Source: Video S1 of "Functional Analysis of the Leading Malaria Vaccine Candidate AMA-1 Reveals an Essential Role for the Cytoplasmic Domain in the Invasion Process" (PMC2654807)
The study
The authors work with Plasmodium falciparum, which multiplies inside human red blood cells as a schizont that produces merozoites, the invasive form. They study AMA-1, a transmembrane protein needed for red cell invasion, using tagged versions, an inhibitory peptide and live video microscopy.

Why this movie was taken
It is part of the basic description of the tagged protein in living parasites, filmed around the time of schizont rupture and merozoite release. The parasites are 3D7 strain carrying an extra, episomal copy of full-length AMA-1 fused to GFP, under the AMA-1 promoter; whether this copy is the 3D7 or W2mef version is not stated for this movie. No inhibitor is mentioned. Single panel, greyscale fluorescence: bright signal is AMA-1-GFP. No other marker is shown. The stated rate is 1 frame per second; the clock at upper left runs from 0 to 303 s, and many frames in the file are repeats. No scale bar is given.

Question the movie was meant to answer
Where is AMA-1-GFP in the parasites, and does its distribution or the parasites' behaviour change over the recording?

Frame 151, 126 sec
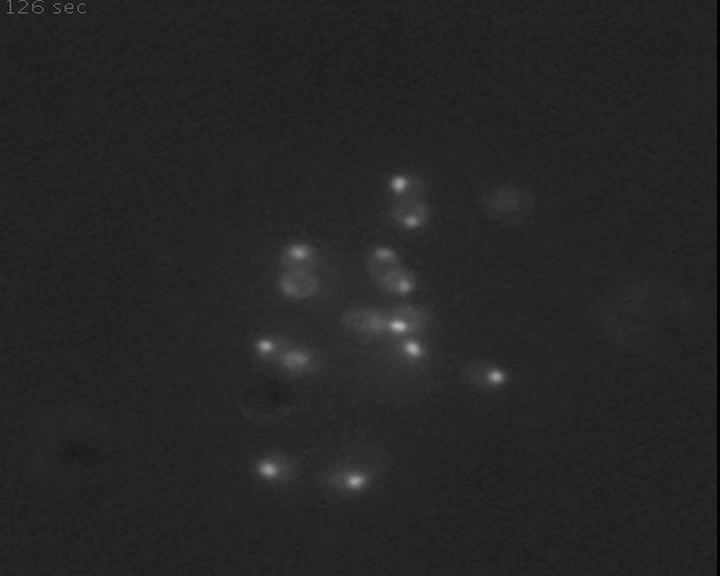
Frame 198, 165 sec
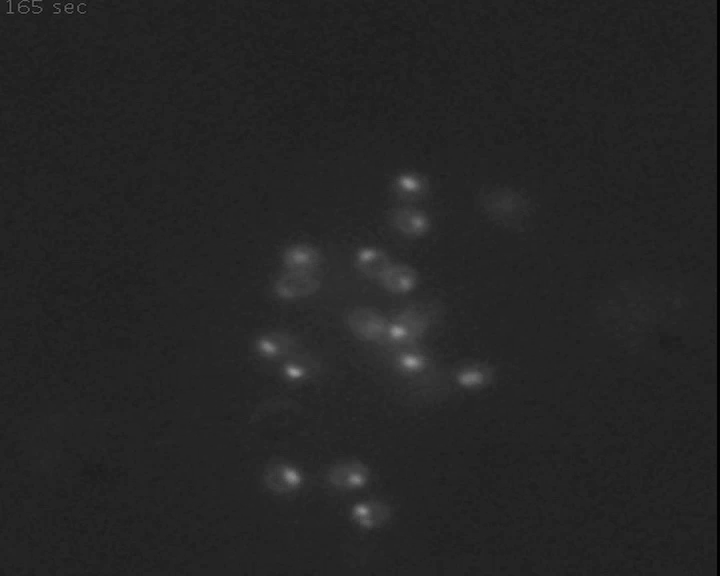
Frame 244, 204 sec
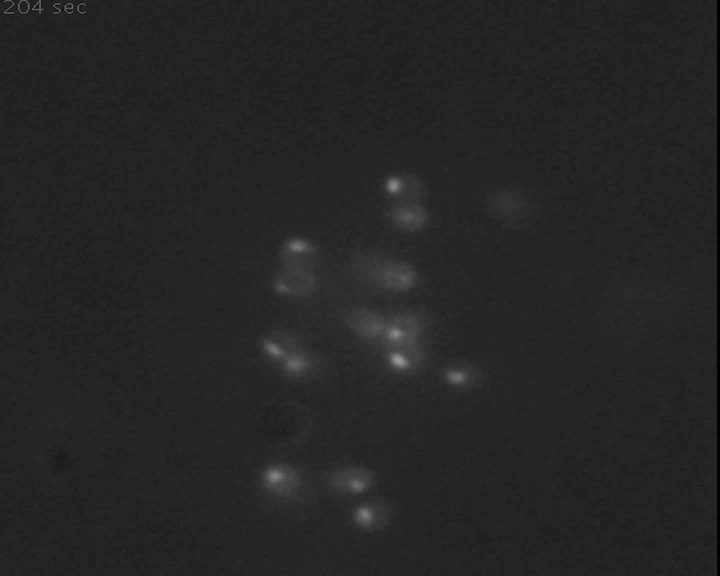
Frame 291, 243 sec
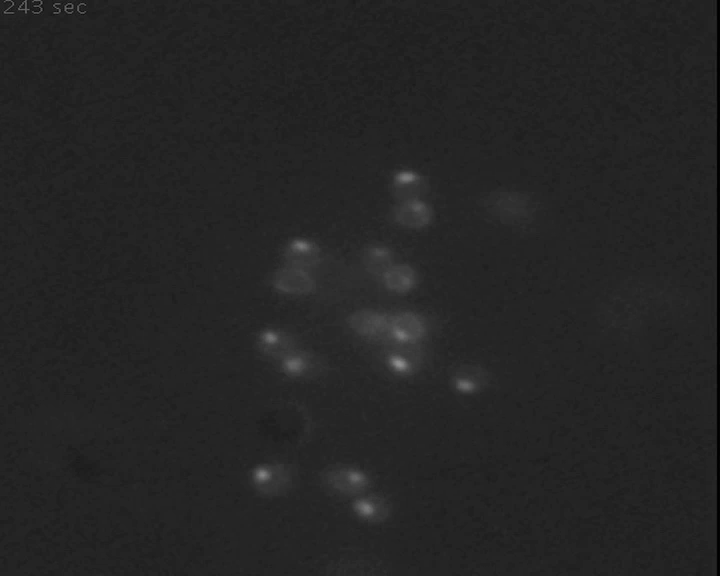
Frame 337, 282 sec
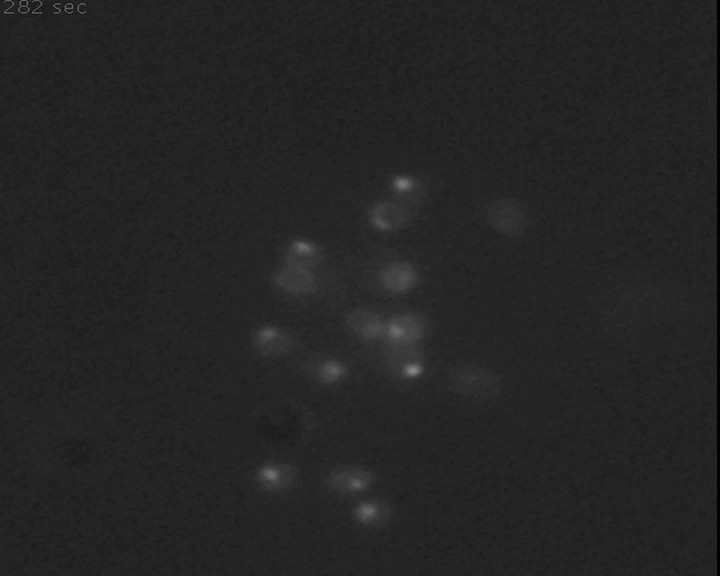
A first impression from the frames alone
Sibling merozoites from one schizont differ in AMA-1-GFP state: one keeps only an outline beside a partner with a strong apical store. From 126 s to 303 s the lower cell shows a hollow outline with at most a small marginal spot, which is lost by about 243 s. The touching partner keeps a bright cap in nearly the same focal plane and illumination. A hollow outline suggests peripheral, not cytosolic, signal. AMA-1 is known to move from micronemes to the surface around egress. Siblings share the same rupture time, so a purely synchronous trigger would not predict this mixture. Inference: discharge may be decided cell by cell, or episome copy number, maturity or contact may set how much is released. A store turned along the line of view could mimic some of this, but is harder to sustain for three minutes in a rocking cell.

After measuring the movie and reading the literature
Sister malaria parasites show AMA-1 stores unequally
After one infected red cell bursts, four of seven measurable sister parasites keep a bright tip of the invasion protein AMA-1 while three look more like faint outlines; uneven spreading of the protein is the likeliest reason, but a single-plane movie cannot rule out that some tips are turned away or out of focus.

The test that would settle this, a z-stack with a membrane marker or surface stain, cannot be run on a single-plane movie. What follows is therefore a description with a preferred reading.

Merozoites leave the schizont with AMA-1 packed at the apex, and the protein then spreads over the surface. Of seven siblings measured here, four stay capped and three become weak-spotted or ring-like. In the upper-left pair, the lower cell's spot-to-body ratio falls from 1.82 (156-210 s) to 1.36 (243-303 s). Three isolated capped siblings have medians of 3.05-4.35 and never fall below 2.48. Only this lower cell is spotless for long.

The first reader's account needs correcting. The lower cell was not outline-only from 126 s. Spots appear at its position at 126, 141-144 and 150 s, reaching a ratio of 3.04, swapping sides and vanishing between images; a weaker spot lasts until about 222 s. Either the cell rocked with a real store or another merozoite passed. The outline is also faint: on average 5-11% above centre after 213 s, helped by the edge facing the bright partner, while the free lower edge measured below centre.

Two explanations compete. In the first, ring-like cells have spread more AMA-1. Their peaks fell to about 0.6 and bodies to 0.8; two capped cells gave 0.69/0.70 and 0.67/0.74. But the third capped cell gave 0.61/0.74, so the margin is thin. The lower cell keeps about 90% of its partner's signal, which argues against low expression. In the second, the store is turned away or out of focus. The lone right-hand merozoite shows this can last: its spot, 64-90 grey levels, drops to 11-20 for at least 39 s. It blurs instead of forming a ring, which favours redistribution for the pair without proving it.

Even if real, the mixture does not show that discharge is decided cell by cell. The paper says apical AMA-1 becomes evenly peripheral over time; siblings at different points of that spread would look like this. Figure 1G prints this very pair, and Figure 1H shows wild-type free merozoites with spots and outlines of varying strength. The authors do not comment on the difference. Others report circumferential AMA1 on free merozoites and variable surface AMA1 during invasion.

Timing is uncertain too: Figure S1 labels run about three times slower than the movie clock, so three minutes may be one. No other movie opened carries GFP. This is an unremarked, single-schizont example of a known redistribution, not evidence of a new mechanism.

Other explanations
1) Rotation/focus hides an intact store: about 35%. FOR: the spot jumps and vanishes between 3-s images at 141-156 s; the lone right merozoite drops from peak 64-90 to 11-20 and stays there for at least 39 s of clock at 264-303 s; the pair's upper-cell peak hardly falls (0.97) despite bleaching, so orientation or focus changes peak brightness. AGAINST: the lone cell becomes a blur, not a ring; the averaged ring persists in A2; D1-D3 never lose their spots in 52 frames. 
2) Unequal starting store (episome dose, maturity): about 7%, may combine with the first. FOR: episomal transgene; PMC3240622, using a similar episomal AMA1 system, refers to those individual parasites that harbour the episome. AGAINST: similar total signal in the two cells. That siblings of one schizont differ in dose is inference. 
3) Bleaching alone: about 3%; siblings share illumination and differ. 
4) Repeated or spliced frames: excluded; repeats add no change.

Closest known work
Nearest: PMC2654807 (opened, source): same cells; prints the pair in Fig 1G and reports apical-to-peripheral redistribution. Left as new: only the count, 3 of 7 siblings weak-spotted or ring-like beside 4 capped ones, in one schizont. 
PMC1291349 (opened): free merozoites show uniform circumferential AMA1; fixed, no live sibling comparison. 
PMC3649973 (opened): AMA1 translocation under PKG control, scored per schizont (about 55% punctate, 45% surface with E64), with an intermediate schizont shown; not per merozoite. 
PMC4732298 (opened): invading merozoites carry AMA1 in the apex, probably unsecreted, or variably on the surface; fixed, not siblings. 
PMC3240622 (opened): episomal AMA1, some translocation visible on a free merozoite. 
PMC2816683 and PMC4270784 (opened): low potassium, calcium and cAMP trigger AMA1 release; population assays. PMC13405623 (opened): not relevant to sibling state. 
No paper found in 9 searches measures live sibling-to-sibling AMA1 discharge; the search covers open titles and abstracts only.

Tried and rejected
Centroid tracking: merged both touching pairs (A1/A2, L1/L2) and drifted in the clump; discarded, fixed boxes used for the pair. Lone right merozoite as a stable capped control: it drops out of view, so it became the positive control for focus/orientation loss. Totals as a decisive test of a hidden store: rejected, since conserved signal fits both redistribution and defocus. Ring darkness as proof of membrane: rejected; contrast is slight and the free lower edge came out below centre. Other movies as replication: transmitted light.

